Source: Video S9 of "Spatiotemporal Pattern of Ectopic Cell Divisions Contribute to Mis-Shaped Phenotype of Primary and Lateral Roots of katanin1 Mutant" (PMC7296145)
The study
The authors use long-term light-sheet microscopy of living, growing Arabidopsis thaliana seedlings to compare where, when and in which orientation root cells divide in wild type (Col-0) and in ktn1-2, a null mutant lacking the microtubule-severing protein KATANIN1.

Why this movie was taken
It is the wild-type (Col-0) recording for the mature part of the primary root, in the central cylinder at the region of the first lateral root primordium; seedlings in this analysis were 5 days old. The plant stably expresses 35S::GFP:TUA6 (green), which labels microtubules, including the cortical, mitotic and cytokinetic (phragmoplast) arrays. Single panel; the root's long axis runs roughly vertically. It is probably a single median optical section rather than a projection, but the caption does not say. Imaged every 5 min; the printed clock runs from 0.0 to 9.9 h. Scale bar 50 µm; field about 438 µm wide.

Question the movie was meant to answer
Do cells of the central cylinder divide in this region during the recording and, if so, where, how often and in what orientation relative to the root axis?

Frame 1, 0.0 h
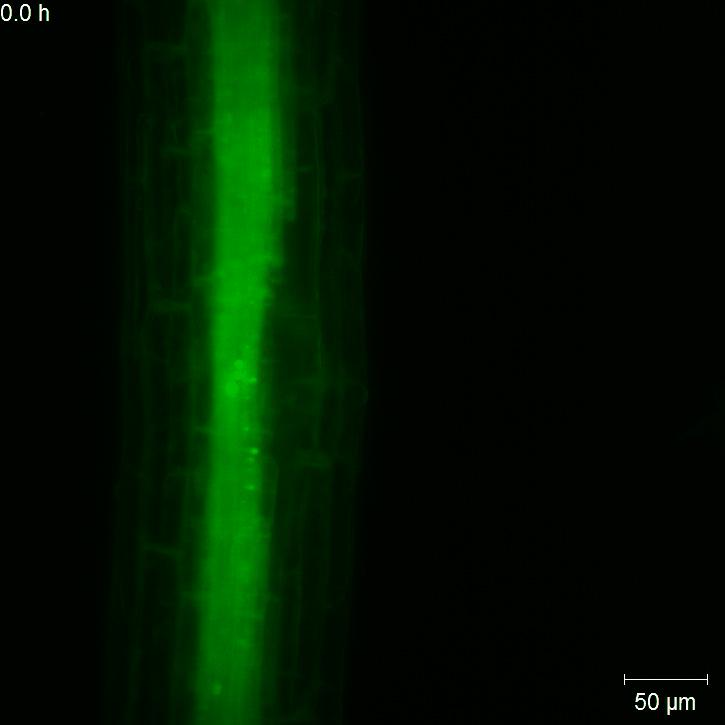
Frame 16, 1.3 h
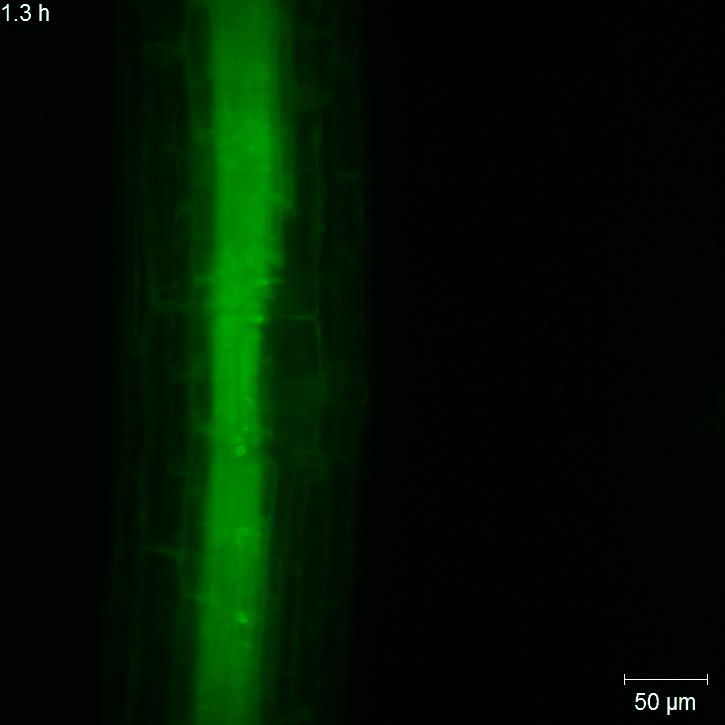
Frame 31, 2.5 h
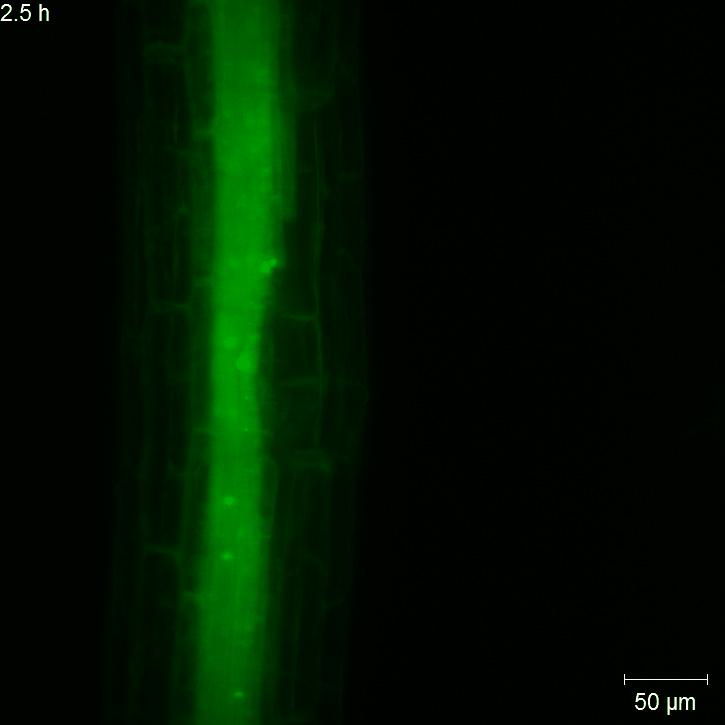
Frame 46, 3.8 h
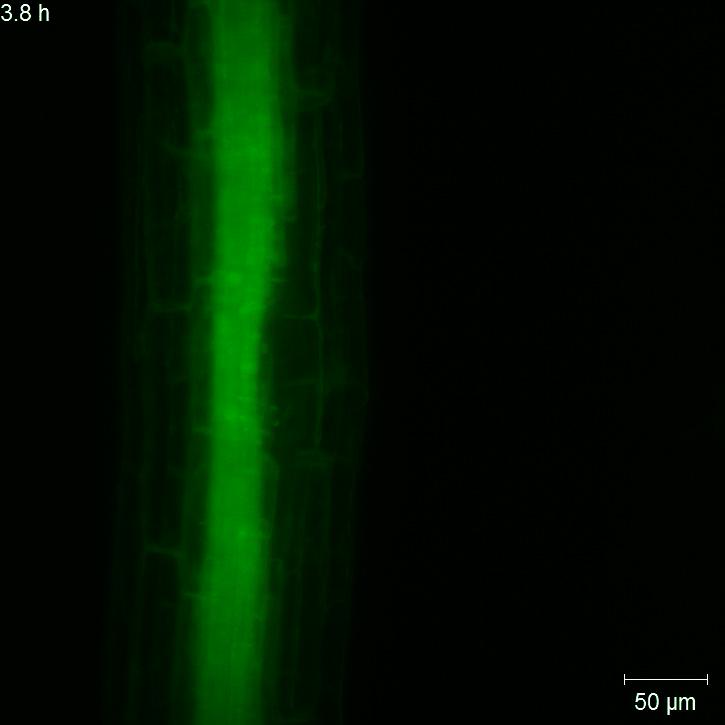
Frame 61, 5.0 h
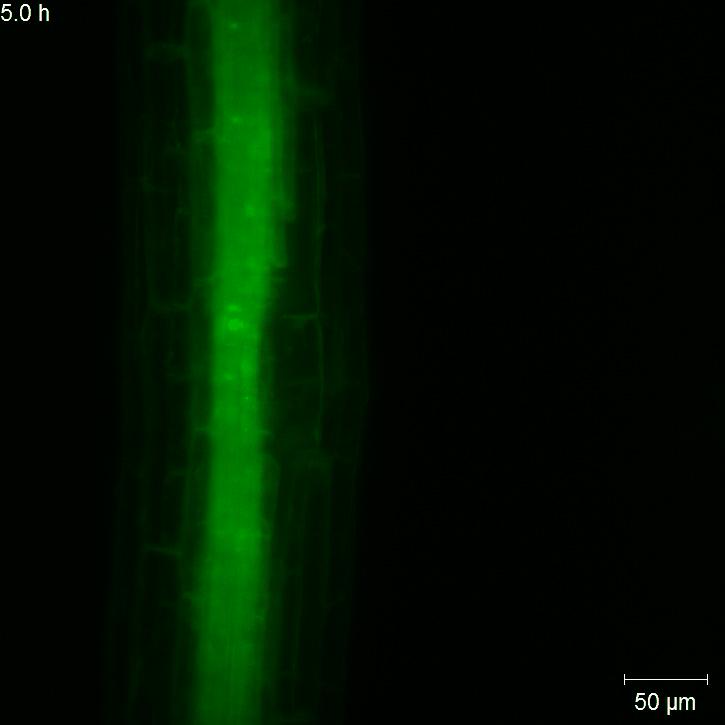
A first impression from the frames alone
Roughly twenty lengthwise divisions in under 10 h in a 'mature' root segment. Seen: GFP:TUA6-rich bodies repeatedly split and part along the root axis, to about 45-90 µm, while the surrounding cross-walls stay still. Established: opposite fronts of an expanding phragmoplast behave this way, and a longitudinal plate adds files or layers rather than length. Inference: the rate over about 440 µm of root looks more like early procambial or pericycle proliferation than isolated lateral root founder divisions. It may therefore be the onset of secondary thickening, overlapping the primordium. The background treats the site only as a primordium region.

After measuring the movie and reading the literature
Lengthwise divisions in the young root's vascular core
In one wild-type Arabidopsis root next to its first side-root bud, 18 cells of the vascular core were seen splitting lengthwise in ten hours, which is what the source paper already counts and maps; whether this is the start of root thickening is plausible but untested here.

What could not be tested comes first. The movie has one tubulin marker, appears to be a projection and shows no segment without a primordium. It therefore cannot show which cells divide, whether the new plane is radial or tangential, or whether the root is beginning to thicken.

What is seen is clear. In this one wild-type root, tubulin-rich bodies appear at a fixed level of the central cylinder, then part along the root at nearly constant speed and stop. I count 18 lengthwise divisions, 14 with both fronts visible, plus one to three faint candidates. Fronts end 37-90 µm apart and move at 0.53 ± 0.10 µm/min; the tissue drifts less than 1 µm. The tracker finds nothing in shuffled frames or cortex. At least three further bodies never part along the axis. Fewer splits occur in the second half (5 against 13), when signal is lower, so the count may be slightly low. The same behaviour is seen in single cells of S13 and S14.

The paper already reports this. Figure 8 shows this root with the tracks and primordium. Figure 9 counts about 14 parenchyma and 3.5 pericycle lengthwise divisions per Col-0 field in 10 h, close to my 18. Figure S7 plots the V-shaped kymograph. That most divisions are not lateral root founder divisions rests on those counts, not on mine.

The reader's second step, early secondary thickening overlapping the primordium, is plausible and untested. A later paper states that first periclinal procambial and pericycle divisions occur in the upper part of 5-day-old wild-type roots, the age imaged. A review shows a later start, with a primary pattern at 7 days. The paper's Figure 9E puts about two thirds of Col-0 parenchyma divisions outside the primordium zone, although its text calls them specific to that zone.

Evidence that the primordium matters locally is mixed. With edges read off Figure 8, 10 of 18 origins lie in about a quarter of the field (p = 0.004). Moving the edges by plausible amounts gives 6-10 of 18 and p up to 0.15, so I claim no enrichment. I also withdraw my earlier statement that neighbours divide end to end in a file: five abutting pairs against 2.2 expected, P = 0.07.

Verdict: the divisions are real and lengthwise, and already counted and plotted in the source. Their link to cambium onset is not made there but follows from known biology and needs markers and primordium-free segments. Low novelty.

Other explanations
(1) Vascular divisions stimulated by the adjacent primordium: for, 10/18 origins in the zone with figure edges; against, 6-8/18 and p 0.10-0.15 with three other edge choices, and the paper's one-third share for parenchyma; about 30% as main cause. (2) Founder/pericycle divisions only: against, Fig 9C,D and 8C; about 4%. (3) Residual primary procambial divisions not linked to thickening: not excluded; about 11%. (4) Moving aggregates or organelles: against, fixed origin, symmetric pairs, match to S13 and Fig S7; under 2%. (5) Noise or drift: 0 tracks in 5 of 5 control runs; under 1%.

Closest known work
PMC7296145 (opened, nearest): same movie, same divisions, counted by tissue and zone; does not name cambium onset. PMC13259593 (opened): cambium activation, defined as first periclinal procambial and pericycle divisions, takes place in the upper part of 5-d-old wild-type roots; same age and tissue, sections and reporters in the passages read, no phragmoplast movie found by my keywords. PMC8793872 (opened): review, same sequence but shown later (7 d primary, 14 d initial divisions). PMC13539979 (opened): cambium cells divide along their longest axis, hypocotyl, plants of about 5 weeks. PMC4610221 (opened): regulators of root secondary growth, scored at 14-17 d. Left as new: only the proposal that these published divisions are early cambial, an inference without a test.

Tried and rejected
Dropped from the first draft: neighbours in one file dividing end to end; 5 abutting pairs against 2.2 by chance, P = 0.07. Weakened: primordium enrichment. Not claimed: synchrony of splits (18 events, one root). Phragmoplast speed against genotype: single cells S13 about 0.65 and S14 about 0.51 µm/min over frames where both fronts are tracked (the printed fits are spoiled by the lower margin and a second event), agreeing with the paper, but pooled arms in S9 and S11 differ little (medians 0.49 and 0.48) and S9 arms are slower than S13. Drift, repeated frames and tracker linking were tested and rejected as causes.

